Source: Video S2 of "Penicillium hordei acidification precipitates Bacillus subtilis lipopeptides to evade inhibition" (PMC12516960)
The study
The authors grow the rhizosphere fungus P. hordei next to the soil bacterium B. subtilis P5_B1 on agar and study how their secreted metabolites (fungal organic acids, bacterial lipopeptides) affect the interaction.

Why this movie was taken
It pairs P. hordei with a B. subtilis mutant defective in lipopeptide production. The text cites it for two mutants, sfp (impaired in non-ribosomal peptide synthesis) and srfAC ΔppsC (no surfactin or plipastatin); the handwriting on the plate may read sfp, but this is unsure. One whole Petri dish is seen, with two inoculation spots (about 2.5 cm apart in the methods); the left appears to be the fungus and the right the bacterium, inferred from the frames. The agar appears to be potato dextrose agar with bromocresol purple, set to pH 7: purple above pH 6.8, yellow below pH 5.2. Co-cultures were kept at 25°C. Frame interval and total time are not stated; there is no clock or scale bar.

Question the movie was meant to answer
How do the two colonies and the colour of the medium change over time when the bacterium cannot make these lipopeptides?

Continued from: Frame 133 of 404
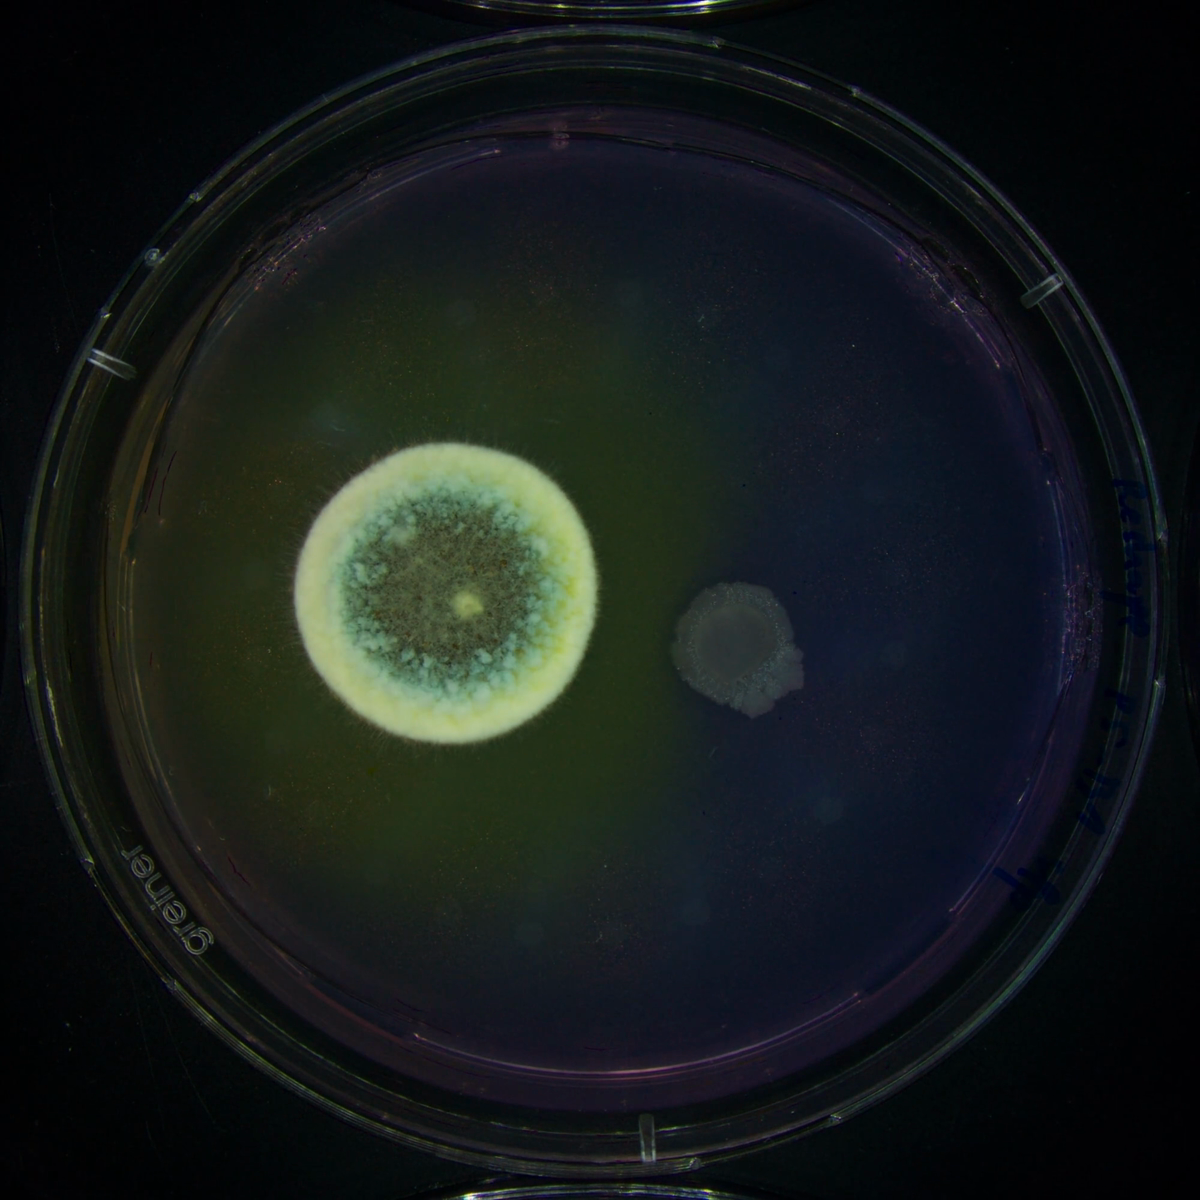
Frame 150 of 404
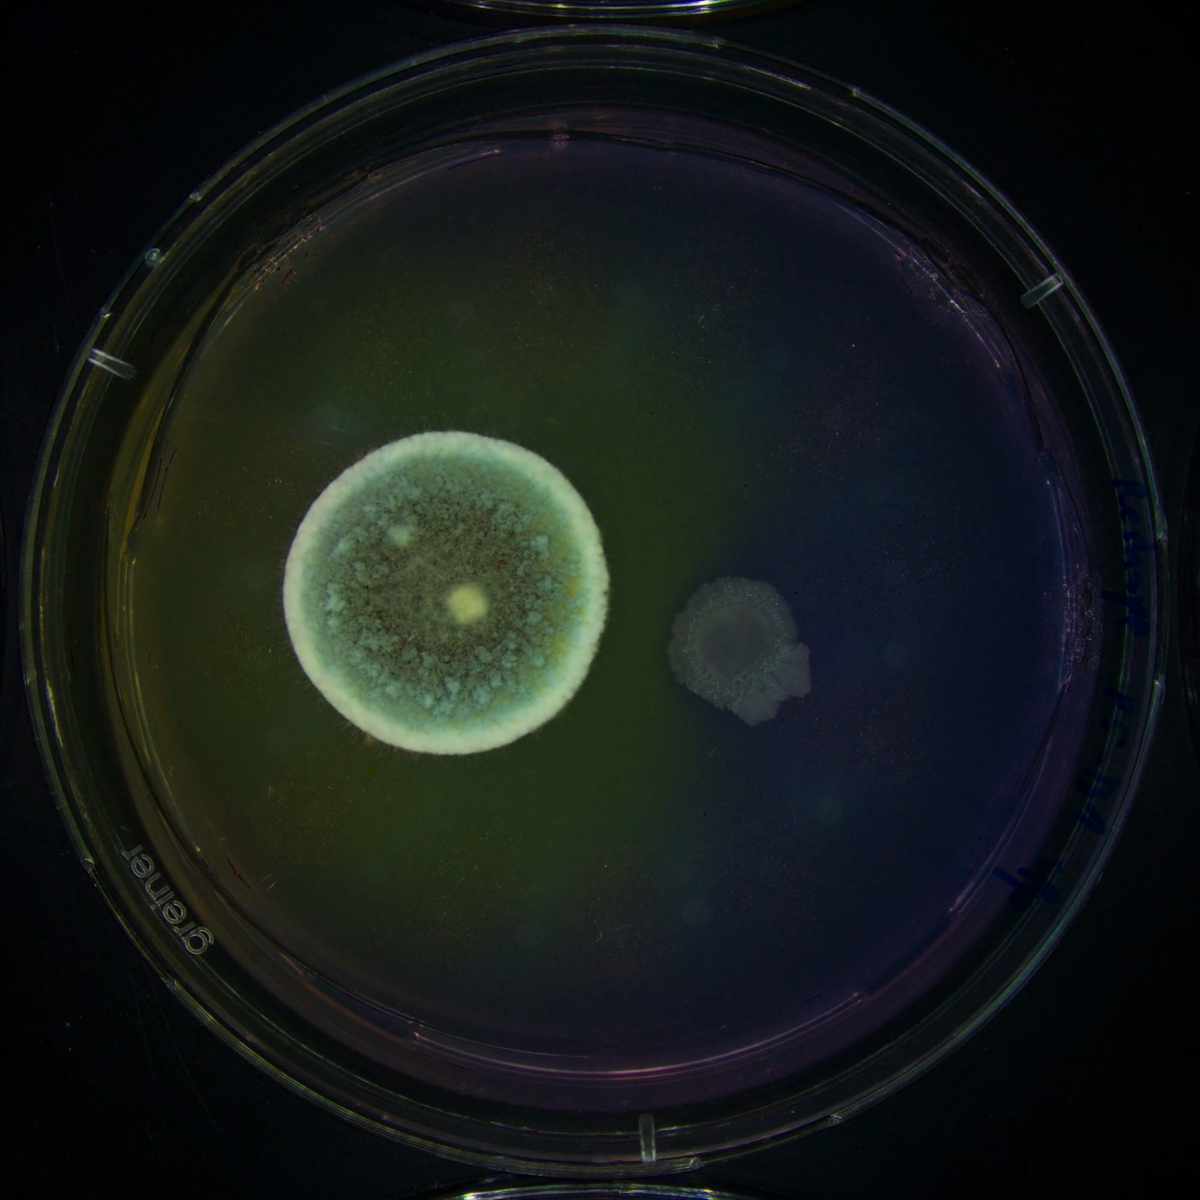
*P. hordei* sends a broad wave of conidiation into mycelium that was still pale: the colony widens by only 7-8%, but its pigmented zone widens by nearly a third and the sterile rim thins to about half. Unlike the earlier clustered front, this new band greens almost evenly around the colony, leaving the old tufts behind it. A whole ring of hyphae may have become competent together, perhaps as nutrients run down. The ring's yellow tone fades as it greens, so it was probably a stage of maturation, although yellow specks, possibly exudate, persist on the side facing the bacterium. The central yellow tuft enlarges, and a second, paler patch becomes more distinct.

Acid continues toward the dish wall behind the fungus, while the transition near the bacterium barely moves.

The mutant widens by nearly a tenth, with its far-side lobe still enlarging. The gap shrinks by about a fifth, and the fungus conidiates just as readily on its facing side, so neither its growth nor its development appears inhibited there.

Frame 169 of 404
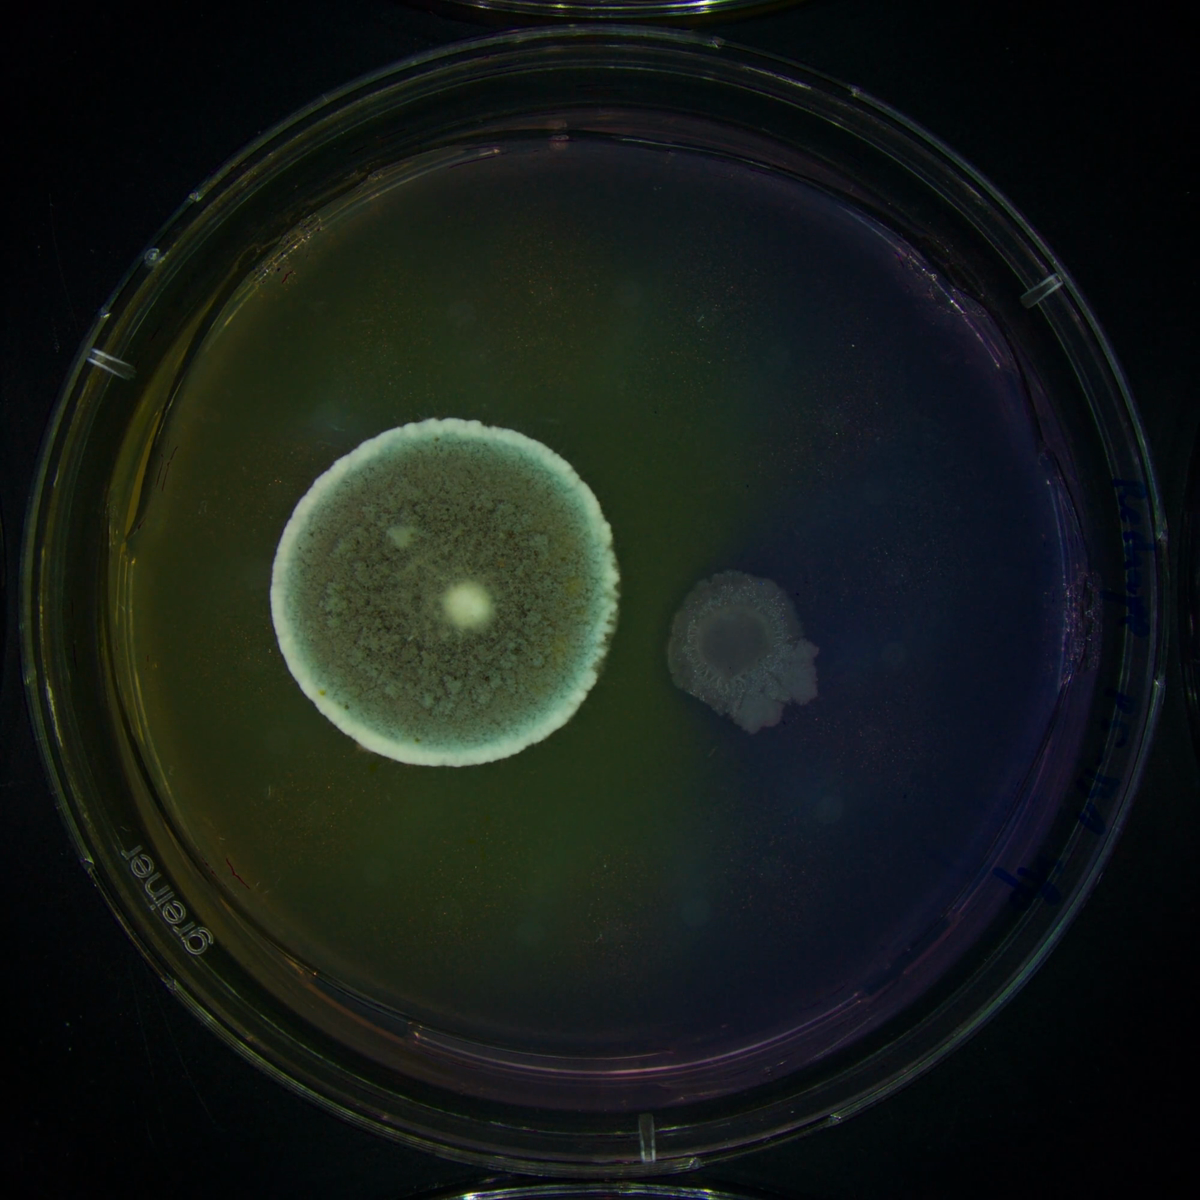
*P. hordei* now mainly matures tissue that has already conidiated. The blue-green tufts fade into grey-brown as conidia probably age and their walls gain pigment, leaving blue-green only in a narrow band behind the pale rim. The pigmented zone widens by about a tenth against 7% for the colony, so the broad wave of new conidiation has slowed. The central tuft enlarges and turns from yellow to cream, still apparently sterile, while the second patch takes on the surrounding green, as if it were conidiating late. By the end of the interval the first few tiny beads, probably exudate, dot the outer conidiating band away from the bacterium.

The fungal margin breaks into small scallops, coarsest on the side facing the bacterium. Groups of hyphae may be advancing unequally as nutrients or pH become patchy, or bacterial metabolites other than the missing lipopeptides may disturb them. Inhibition is not shown, because that side advances nearly as far as the far side.

The mutant widens by about 6%, entirely at its far-side lobes, because its facing edge has stopped moving since the start of this interval. The gap shrinks by about an eighth to a fifth, depending on whether the sparse fringe is counted, so only fungal growth closes it. The pH transition beside the bacterium still holds.

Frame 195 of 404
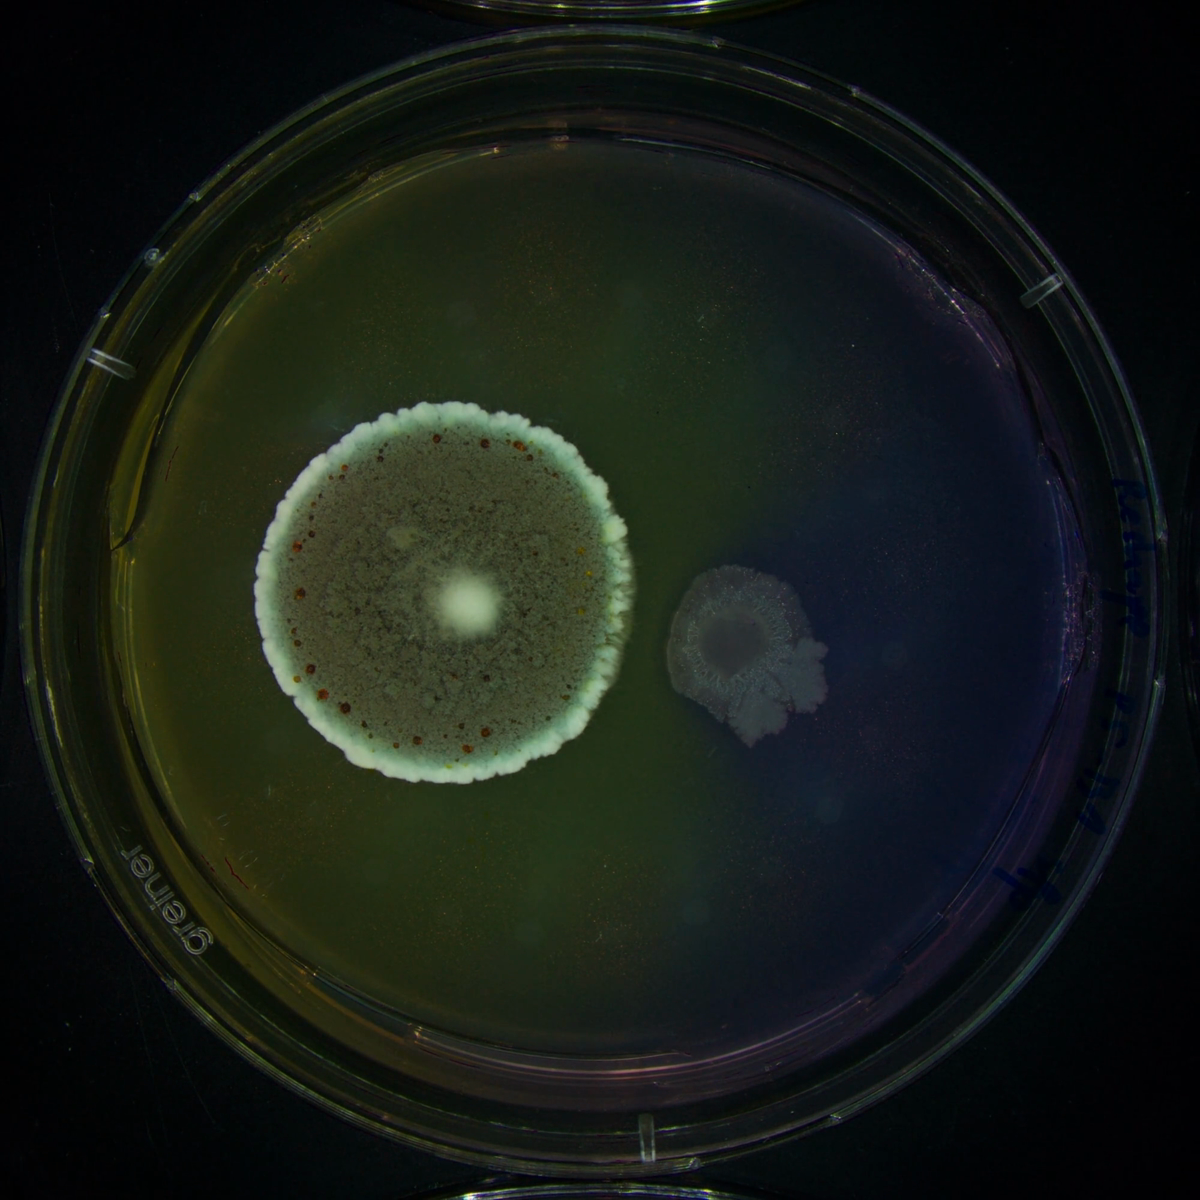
*P. hordei* now shows a secretory phase as it matures. The few small beads around the outer edge of the conidiating zone multiply, first on the sides away from the bacterium, then around most of the ring; they swell and darken from yellowish to red-brown. They are probably exudate, fluid that penicillia often expel loaded with pigments and other metabolites. Beads facing the bacterium stay smaller and yellower, perhaps because of a different age, composition or local chemistry.

Meanwhile the blue-green band mostly greys as conidia mature, and the pale rim thickens, so the margin is outrunning new conidiation. Scallops now encircle the colony, but the side facing the bacterium begins to differ: its dense mat advances only about two-thirds as far as the other sides, while a thin, sparse fringe opens ahead of it and keeps pace with them. Hyphal tips there still extend, but branching or aerial thickening lags, as mild effects of remaining bacterial metabolites, local pH or depleted nutrients could produce. Measured to the fringe, the gap shrinks by nearly a third, without arrest.

Acid spreads around both flanks of the bacterium, but the agar behind it stays more basic. The mutant widens by about 7%, almost entirely through its far-side lobes.

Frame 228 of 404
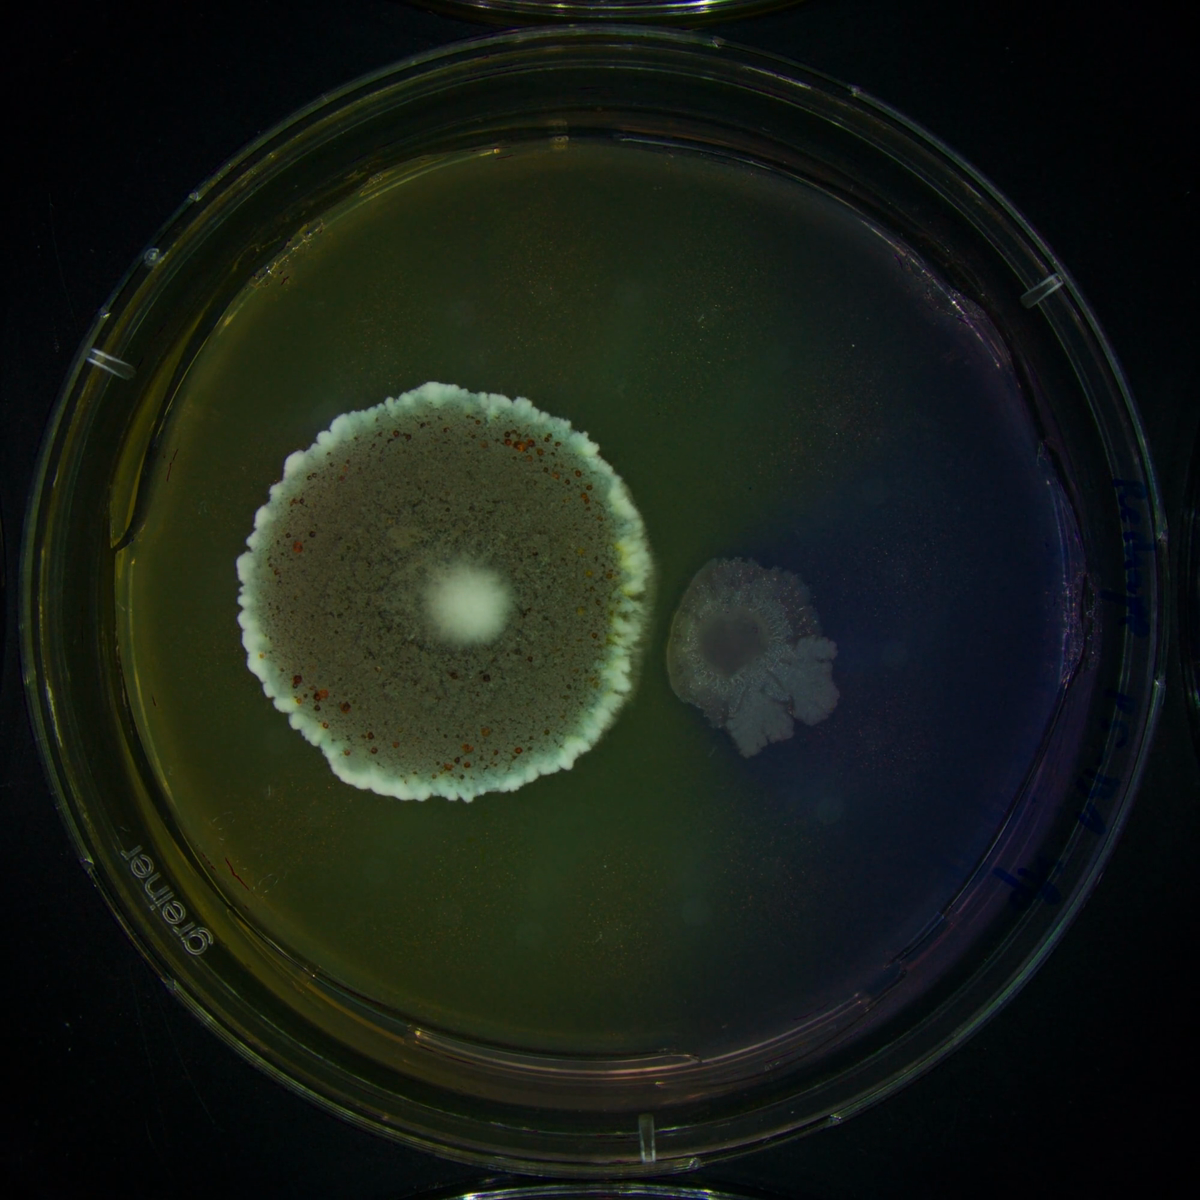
*P. hordei* keeps growing toward the bacterium without stopping. The colony widens by about a tenth, its facing and far margins advance almost equally, and the gap to the sparse fringe shrinks by more than half without contact. The facing margin does differ in form: its dense mat stays 6-9% closer to the colony centre than on the other sides, and its rim breaks into yellowish radial tufts with a thin, sparse fringe ahead. Bacterial metabolites, local pH or nutrient depletion could alter branching and pigment there without stopping the tips. Lobes deepen all round, so uneven advance is partly intrinsic.

Red-brown exudate beads become more numerous behind the rim, while the central tuft widens by about a sixth and stays sterile-looking.

Acid now reaches farther past the bacterium's flanks, but the agar directly behind it stays basic, although some of it lies nearer the fungus than acidified agar to the side. Dilution alone now looks less likely; the mutant probably consumes or neutralises acid, perhaps by releasing ammonia. Its facing edge stands still while its far-side lobes widen it by about 7%.

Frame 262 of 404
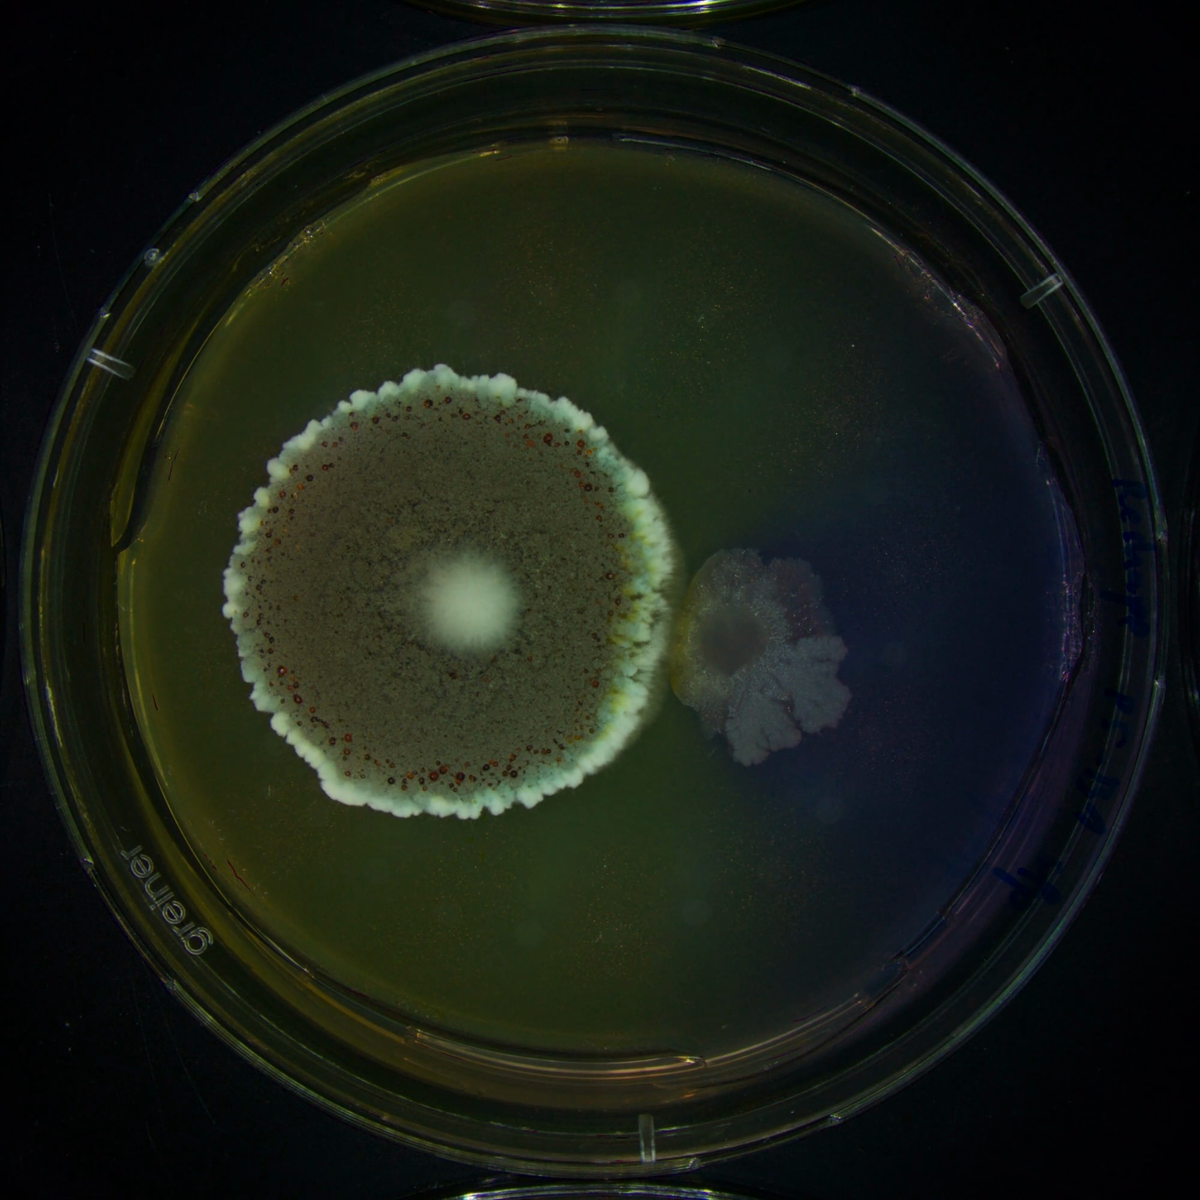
*P. hordei* now reaches the bacterial mutant without leaving a clear inhibition zone. The colony widens by 8-9%. Its dense facing mat, which had lagged, now advances about twice as far as the opposite margin and catches up, while the thin fringe ahead appears to meet the bacterial edge near the end of the interval. Hyphal tips therefore still extend beside the bacteria, although this scale cannot show whether they enter the colony.

The mutant's facing edge becomes progressively yellower. This starts just after the interval begins, while bare agar still separates the fringe from the bacteria, so hyphal overgrowth cannot explain its onset; acidification beneath the bacteria or diffusing fungal pigment could. The basic sector behind the bacteria persists but narrows as acid advances around its flanks, suggesting that local neutralisation is being pressed from both sides. Growth continues mainly through the far-side lobes, widening the mutant by about 5%.

Behind the fungal rim, some earlier orange exudate clusters fade while smaller, darker red-brown beads form a more complete ring. Exudation thus probably follows the advancing conidiation front, with older drops dried or resorbed. The sterile-looking central tuft widens by about a tenth.

